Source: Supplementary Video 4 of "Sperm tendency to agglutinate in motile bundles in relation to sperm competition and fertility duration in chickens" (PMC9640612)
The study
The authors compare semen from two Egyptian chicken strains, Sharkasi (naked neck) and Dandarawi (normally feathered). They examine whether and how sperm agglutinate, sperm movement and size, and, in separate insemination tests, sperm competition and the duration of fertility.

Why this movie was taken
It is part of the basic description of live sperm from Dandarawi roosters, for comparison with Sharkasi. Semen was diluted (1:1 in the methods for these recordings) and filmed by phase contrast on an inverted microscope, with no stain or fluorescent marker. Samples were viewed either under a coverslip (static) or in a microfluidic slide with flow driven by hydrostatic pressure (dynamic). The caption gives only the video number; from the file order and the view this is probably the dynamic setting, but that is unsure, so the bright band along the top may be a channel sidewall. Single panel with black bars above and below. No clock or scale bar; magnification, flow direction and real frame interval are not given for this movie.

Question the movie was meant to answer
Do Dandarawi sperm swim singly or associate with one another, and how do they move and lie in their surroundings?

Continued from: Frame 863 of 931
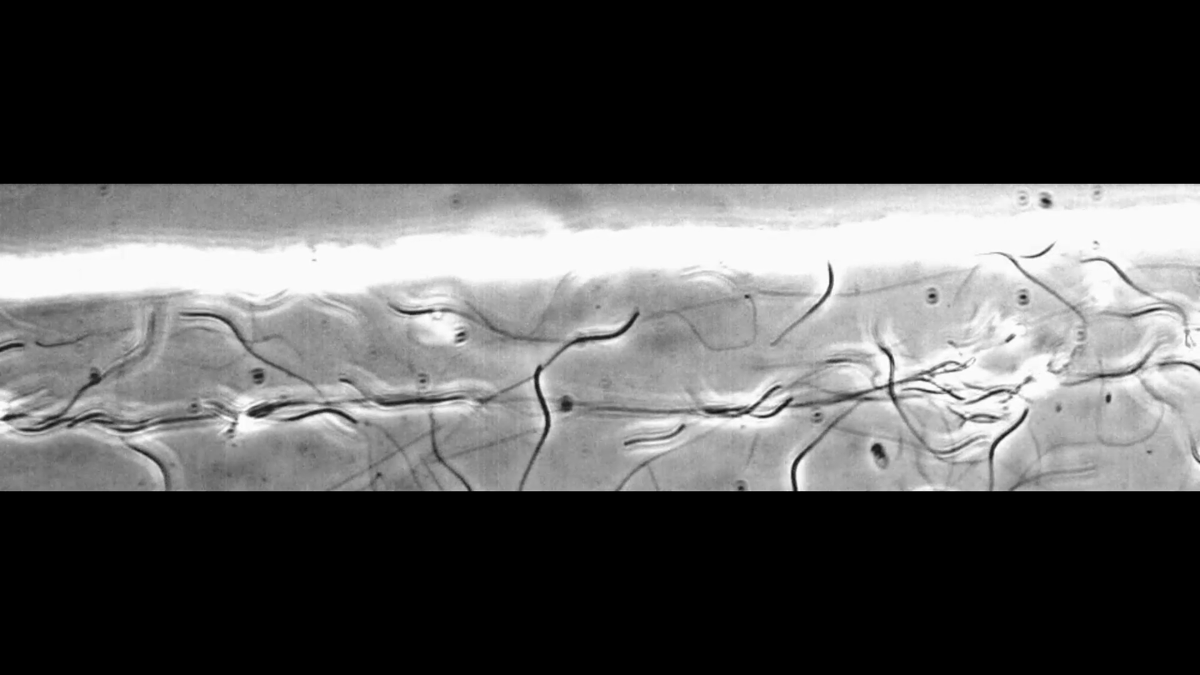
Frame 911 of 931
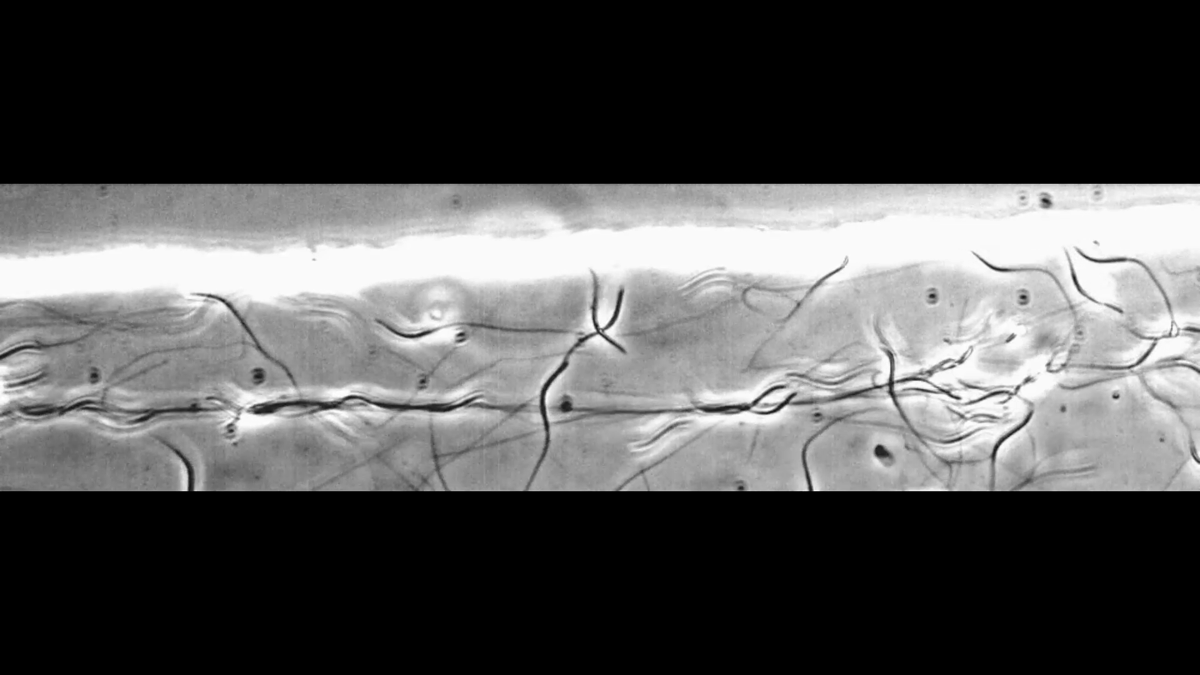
Thrust keeps drawing sperm off the cable, while meetings between free cells look more like entanglement than orderly agglutination. Between cable and wall, the swaying sperm that had been following the sidewall runs its front into the wall's glare, bends round and comes back down onto the front of the cell that crossed from below. Its tip meets that front and slides past it into an X that persists as both arms flex. A mechanical catch or mild adhesion could hold them, as could simply passing at different depths. The steep sperm stays just behind, its tip swinging beside the first cell's rear with little net advance, so a shared path may be forming.

Near one end, a wall-bound sperm leaves only fine tails leading back to the cable, and the cell that dived through the core swims away below, its tail trailing. Another below the cable swings between similar curves yet inches away, its dark front gradually passing out of view, so a repeated pose need not mean a held cell. The core remains continuous, so overlapping members, or an unseen strand, still suffice to maintain it.

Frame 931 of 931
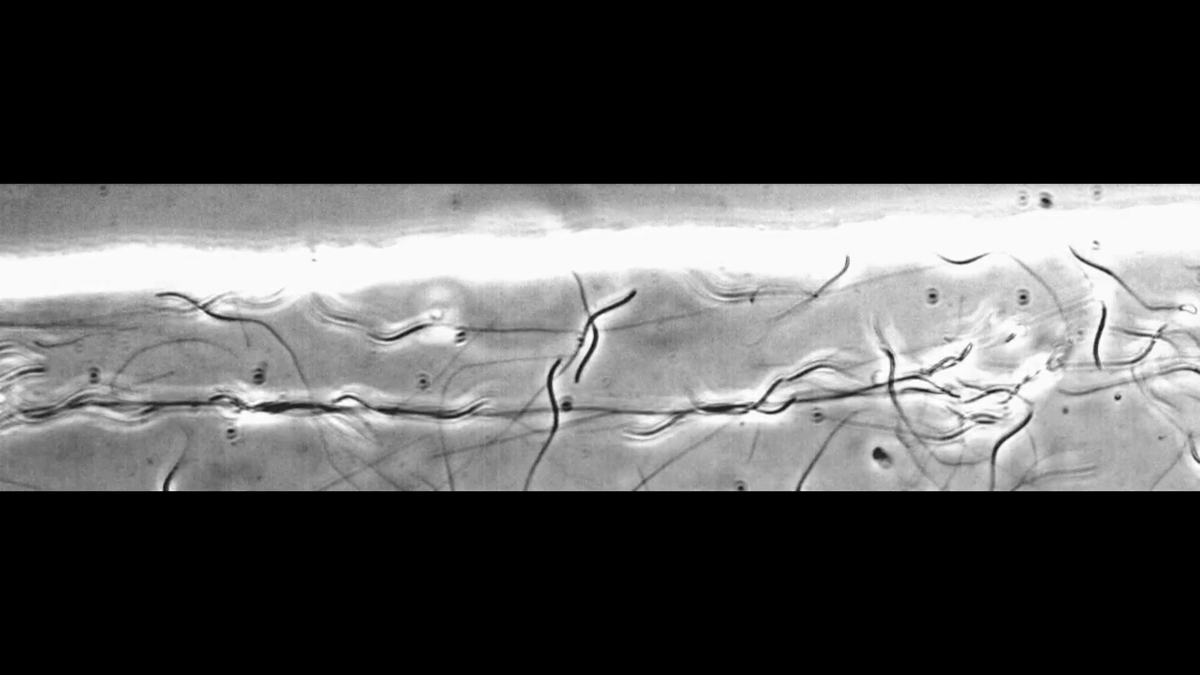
Two fronts that seemed caught together slide past each other, so the X between cable and wall was probably a passing contact rather than a lasting bond. The sperm from the wall draws its whole dark front through the crossing until only thin tail remains behind it, while the other edges wallward. Both keep flexing, so flagellar thrust probably overcame any catch, though they may have passed at different depths. The steep sperm behind them gains almost nothing.

Beyond the tangle, another sperm descends from the wall in alternating sweeps until its tip crosses a strand; capture cannot be judged yet. Its neighbour points its front wallward while its hind end flips between dark knob and open ring, favouring a coiled or folded tail turning through focus.

The core survives as the movie ends. These Dandarawi sperm therefore swim singly, yet also associate loosely and reversibly; whether adhesion, entanglement or an unseen strand maintains the cable remains unresolved.

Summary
Rooster sperm, thin and flexible, push themselves forward with dynein-driven flagellar bends, while loose contacts with neighbours and the sidewall slow or redirect them. From frame 1, many lie lengthwise in a narrow cable that ends in a tangle, with beating cells around it. Sperm cross the cable in both directions from the start (frames 1–57), some probably at other depths, and one swims up from below to stand wholly on the wall side by frame 371. Membership changed while the cable persisted. A visitor from below touched the cable and swam off by frame 231, a front arched out and left by frame 289, and another that had crossed the line swung back and lay along it by frame 325. Around frames 457–483 the strands splayed into loops, and a front turned out across the core. Its trailing tail came free by frame 581, and the loops closed. A front that had turned back from the sidewall settled into the cable by frame 749, peeled off by frame 789 and dived past the core by frame 863. Cells heading different ways fit self-propulsion better than strong flow, as does a small tumbling particle that made almost no net progress along the wall between frames 261 and 921. The cable was still there at frame 931.

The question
The movie answers partly. Dandarawi sperm do both: many swim singly, by side-to-side bending with uneven progress, and others lie lengthwise in a cable or cross in pairs and nodes. Frames 1 and 931 show both states, frame 325 shows joining, and frames 289, 581 and 789 show release. Most associations that could be followed were temporary, including X-shaped contacts between free fronts (frames 421 and 911), the second of which was sliding apart by frame 931. In their surroundings, cells lie along the cable, cross it steeply or flex at the presumed sidewall, which guides some of them back toward the cable. True agglutination is not established: adhesion, entanglement and an unseen strand all fit. In Sharkasi semen, thread-like bundles are reported to be held by wrapped tails and an adhesive substance (PMC9338266), which this movie cannot show. Swimming speed and the Sharkasi comparison cannot be judged here.

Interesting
1. The tangle, including a hooked cell at its margin, keeps nearly the same layout in frames 289, 483, 709 and 931 while nearby sperm move. Immotile sperm or hidden material may scaffold the cable. I am confident of the persistence, much less of the cause. Viability dyes, DNA and glycoprotein stains, and DNase or mild protease treatment could test it.

2. The cable outlasts its members, and its loops close after a cell leaves (frames 483–581), suggesting elastic or sliding contacts. I am moderately confident, because overlap hides depth. Three-dimensional tracking of sparsely labelled sperm, with and without reversible motility inhibition, would measure turnover and show whether beating maintains or loosens it.

3. The knobbed cell of frame 1 becomes a compact oval (frames 483, 709 and 931), remaining near its original place. Tail coiling or folding, perhaps from osmotic or membrane damage, could explain this, but tilt and focus could too. My confidence is low. Membrane-integrity dye, focal stacks and altered osmolality would help decide.

